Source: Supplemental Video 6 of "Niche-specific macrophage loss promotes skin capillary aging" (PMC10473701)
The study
The authors use intravital two-photon microscopy to image the hind paw (plantar) skin of live, anaesthetised mice, and study macrophages associated with the capillaries of the upper dermis, blood flow and capillary repair.

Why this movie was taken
It is part of the description of the laser-induced clot model, in which a focused 940 nm beam (about 1 s) is used to stop blood flow in a single capillary segment. The mouse is Csf1r-GFP; R26-mTmG. Green: macrophages (Csf1r-GFP). Red: capillaries (membrane tdTomato from mTmG). White: red blood cells, by third harmonic generation; the paper does not say what the faint grey background texture is. Yellow arrowhead: clot site. Single panel. The first frame is labelled "Laser-induced clot" and the last "70 min"; the methods give 5–10 min between time points for time-lapses. Images are typically projections of 4–8 µm of optical sections. Scale bar 50 µm. The animal's age is not stated for this movie.

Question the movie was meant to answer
What, if anything, do the macrophages near a capillary do in the period after a clot is made in it?

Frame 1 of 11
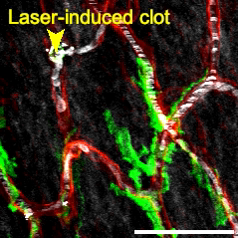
Skin capillaries are narrow endothelial tubes that carry red cells in near single file. Here membrane tdTomato outlines their walls, third harmonic signal marks the red cells, and Csf1r-GFP marks the resident macrophages. Several macrophages lie stretched along capillary walls, where they could sense the endothelium and clear debris. One branched cell also reaches into the tissue between vessels.

The laser has just injured one segment, probably by damaging endothelium and triggering platelets and coagulation, neither of which is labelled. Dense, irregular signal plugs the bend at the arrowhead. Red cells look packed in the adjoining side limb, while below the plug a few keep discrete, rounded outlines and the lumen beyond them looks nearly empty, as expected if flow has stopped. Neighbouring capillaries show fine regular striping, which fits red cells moving while the beam scans, so perfusion there probably continues.

No macrophage clearly occupies the clot; the flecks of GFP-channel signal within it could be autofluorescence from laser-damaged material. The nearest obvious macrophage process, the tip of the branched cell, ends roughly 40 µm away. The test is whether these cells stay on their own vessels, extend processes or migrate to the blocked segment, and whether its flow returns.

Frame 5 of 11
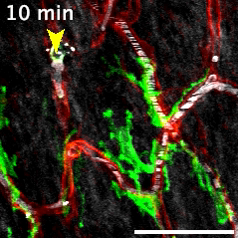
By the 10 min label, the macrophages are remodelling their processes while their bodies stay on or beside their own vessels. The clearest response comes from the macrophage on the striped capillary to the clot's side. Its short spur has become a branched, fine-tipped arm reaching about 15 µm into the tissue, roughly toward the clot but still some 20 µm short. The branched interstitial cell now has two knobbed tips and several side twigs, yet its leading tip has hardly advanced. This fits actin-driven probing, perhaps biased by damage signals such as ATP, although routine surveillance or a small focal shift could contribute.

The injured segment remains blocked: red cells below the plug stay packed and unstriped. The side limb has lost its red-cell column, and its wall now ends bluntly short of the clot, suggesting collapse, retraction or loss from the imaged slab. Elsewhere, one descending capillary gains striping while another nearly empties, so flow is redistributing or simply fluctuating.

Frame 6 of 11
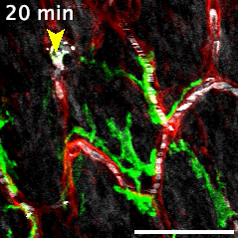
Over these ten minutes, probing becomes directed extension, with macrophages sending long processes toward the blocked segment while their bodies stay in place. The arm from the macrophage on the neighbouring striped capillary advances about 12 µm, roughly 1.2 µm/min, and now ends as a thin, beaded process about 5–10 µm short of the plug. The interstitial cell grows a second arm along the outer wall of the lower capillary to its bend, with a branch nearly 20 µm long rising toward the injured vessel. Dim GFP streaks on that vessel's other flank also lengthen toward the clot, probably from a further macrophage partly out of plane. Persistence in the same direction from several places argues against routine surveillance alone and suggests an attractant from the injury, perhaps ATP, driving actin-based protrusion.

The response is selective: the interstitial cell's two central tips draw back slightly. The macrophage beneath the lower capillary loses the arm it had along the striped vessel's far wall, and the neighbouring cell's opposite spur starts to shorten.

No macrophage has clearly reached the clot. Red cells below the plug stay in almost the same positions, so they are stalled. Most neighbouring vessels still carry red cells, but the descending capillary that was emptying has now faded from view, wall included, which could be collapse or a shift out of the imaged slab.

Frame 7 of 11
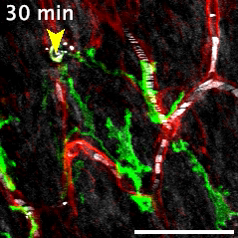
The macrophages are now reaching the clot margin from two sides, and the response looks like cytoplasm being redirected within each cell rather than whole-cell migration. The interstitial cell's arm is fastest, its branch from the lower capillary's bend advancing about 16 µm beside the blocked segment (1.6 µm/min), with a fainter GFP patch just below the plug that may be its tip. The arm's distal part has thickened while its base, running back to the cell, has thinned to a thread.

The neighbouring capillary's macrophage advances more slowly, its beaded tip touching the bright debris within about 5 µm of the plug. Meanwhile, that cell's opposite spur shortens by about 11 µm and the interstitial cell's spur on the striped capillary retracts, consistent with polarisation toward an injury signal. The macrophage portion beneath the lower capillary, some 85 µm from the clot, also pulls in its flank process and rounds up, shrinking in span from about 20 to 12 µm. A thin strand joins it to the interstitial cell, so it may be feeding the same extension, although part of it could have left the imaged slab.

The plug looks smaller, perhaps compacted or shifted in focus, but red cells below it stay in place and unstriped, so flow has not returned.

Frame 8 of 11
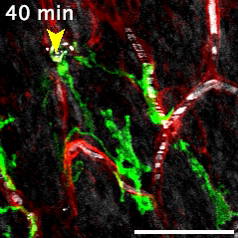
The interstitial macrophage's long arm now appears to have reached the underside of the clot. The faint patch below the plug has become a bright knob about 5 µm wide, continuous with the arm, which supports its being the tip. The shaft behind it has thinned, so cytoplasm is probably flowing forward into the tip as it meets the damaged wall or debris. Contact is visible; engulfment is not.

The neighbouring capillary's macrophage has switched from advancing to spreading: its arm ends in a broader, branched tip beside the debris, with little net gain. Its opposite spur shortens by about 9 µm, strengthening the case for polarisation toward the injury.

The interstitial cell's central tips no longer stay put: the one nearer the clot advances about 5 µm while its partner shortens slightly. It also shows a thin process across the lower capillary, away from the clot, so some probing remains undirected.

Red cells below the plug remain unstriped, so contact has not restored flow.

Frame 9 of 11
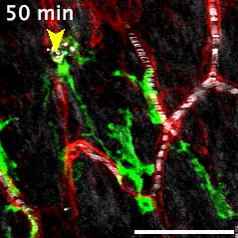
The macrophages are now concentrating their contact at the clot and withdrawing other processes. GFP signal newly surrounds the bright debris beside the plug and runs on several micrometres past it, on the side away from both responding cells. It could be the neighbouring macrophage's branched tip wrapping damaged material, or another macrophage arriving from beyond the clot; uptake is not shown. Behind that tip, about 10–12 µm of the neighbouring cell's shaft has vanished and its near part ends in a knob. The thread may have thinned below detection, left the imaged slab or snapped during retraction. The cell's opposite spur is gone.

The interstitial cell's long arm keeps its knob under the plug, while its branch over the capillary bend and its process across the lower vessel retract. Its central tip nearer the clot also falls back about 8 µm, so its earlier advance may have been ordinary probing. Its side spur broadens against the still-perfused capillary, so contact with healthy vessels continues.

Red cells below the plug remain unstriped and in the same places, indicating no restored flow.

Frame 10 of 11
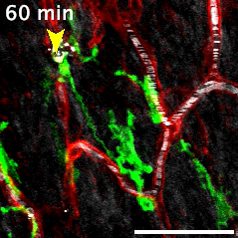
The macrophages near the clot now largely hold their contact. The interstitial cell's long arm keeps its knob against the plug and has lost its mid-shaft side twig, leaving one cleaner strand. A small GFP-positive patch has appeared at the upper end of the injured vessel below, so the tip may be spreading onto damaged endothelium.

Beside the debris, the GFP signal is now a slender process running well past the clot and bending, at its other end, toward the blunt end of the side limb. The neighbouring capillary's macrophage still ends in a knob, separated from this piece by a gap of about 9 µm. Its length on the far side favours another macrophage entering from beyond the clot, and makes wrapping by the neighbouring cell less certain.

The interstitial cell's central tip regains about 7 µm, so it is still moving back and forth. Its side spur facing the perfused capillary shortens. Red cells continue through the lower and striped capillaries, but those in the blocked segment keep the same arrangement as ten minutes earlier, so its flow has not visibly returned.

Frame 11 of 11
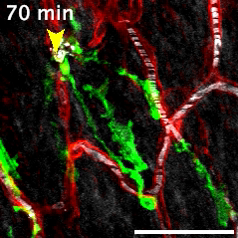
The interstitial macrophage now commits a second arm toward the clot. Its central process nearer the injury lengthens by about 17 µm in ten minutes (roughly 1.7 µm/min, matching the first arm's fastest advance) and forks, its leading tip some 18 µm short of the plug. The partner process shortens by about 6 µm and the spur facing the perfused capillary draws in, as if membrane and actin were being redirected toward the injury. After its earlier back-and-forth, this tip's long advance suggests attraction persists at 70 min, although one interval cannot exclude a large exploratory extension.

The first arm keeps its knob under the plug, and the dim GFP streaks on the blocked vessel's other flank now reach close to the plug. Faint GFP fragments from the debris-side process narrow the gap to the neighbouring macrophage from about 9 to 6 µm, although that cell's knob has itself drawn back slightly, so a thinned connection is again possible.

Red cells again fill the short stub of the descending capillary at the neighbouring junction, which carried them at the start. The blocked segment shows only faint, unstriped outlines; its trapped red cells have faded, through lysis, drift or focus. Macrophages have contacted the clot without visibly clearing it or restoring flow.

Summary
Resident macrophages lie along skin capillaries and can reach injury by extending processes while their cell bodies stay put. The laser blocked one capillary bend, leaving stalled red cells and an initially macrophage-free plug apart from ambiguous flecks. By 10 min, the macrophage on the neighbouring perfused capillary had grown a branched arm. By 20 min, this arm and one from the interstitial macrophage were heading toward the plug, advancing at roughly 1–1.6 µm/min. The interstitial cell's arm appeared to touch the plug's underside by 40 min and remained there to 70 min. Dim GFP streaks also crept up the blocked vessel's other flank, by about 17 µm between 10 and 70 min. Meanwhile, macrophages withdrew processes elsewhere: the neighbouring cell lost its opposite spur between 10 and 50 min, and the portion beneath the lower capillary rounded up, mostly by 30 min. By 50 min the neighbouring cell's arm looked interrupted, and GFP signal appeared past the clot, probably from another macrophage. Between 60 and 70 min, a second interstitial arm lengthened toward the clot. Damage signals such as ATP may guide this growth; nothing here reports them. The trapped red cells kept nearly the same arrangement from 10 to 60 min, then faded; no flow returned, while most neighbouring vessels carried red cells.

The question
Nearby macrophages respond to the clot by extending processes to it, without visible migration of their bodies. Frame 1 shows the starting gap, frames 5–7 directed growth, frame 8 apparent contact, frames 9–10 contact maintained, and frame 11 a second arm approaching. In the study's time-lapses of skin without a laser clot, macrophages hold their shape better over 50 min, which supports a response to injury. The movie answers clearly for extension and apparent contact over 70 min, but only partly for what the response achieves. It shows neither definite engulfment nor restored flow, and it ends too early to judge repair. With one clot and neither pre-injury footage nor a sham-irradiated vessel, it cannot separate the clot from laser damage as the trigger.

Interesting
1. The neighbouring macrophage gives up contact with healthy vessel as it responds: its spur disappears and its GFP-covered area on the perfused capillary falls by more than a third (frames 1, 6, 11). Membrane and actin may be limited and shared between sites. Moderately sure, since the upper part of that vessel also fades, so focus could contribute. Test: measure coverage in full volumes after clotting and sham exposure.

2. The rounded, dark-centred swelling beneath the lower capillary (frames 8–11) is what remains of a branched structure about 85 µm from the clot. It lost its processes and about two-thirds of its visible area, mostly by 30 min, while staying joined by a strand to the interstitial cell. It may be the nucleus-containing body, anchored at a vessel while its arms explore. Low to moderate confidence; two touching cells, or loss from the slab, are possible. Test: nuclear label with sparse multicolour labelling.

3. Distance alone may not decide which macrophages respond. A process at the field's edge came within about 31 µm of the clot at 10 min, similar to the responders' starting gap, yet wavered and withdrew. Low confidence, with one process at the edge of one plane. Test: map responses against distance with an ATP sensor, then block P2Y12, which directs microglial processes toward ATP (PMC7769883), or degrade ATP with apyrase.

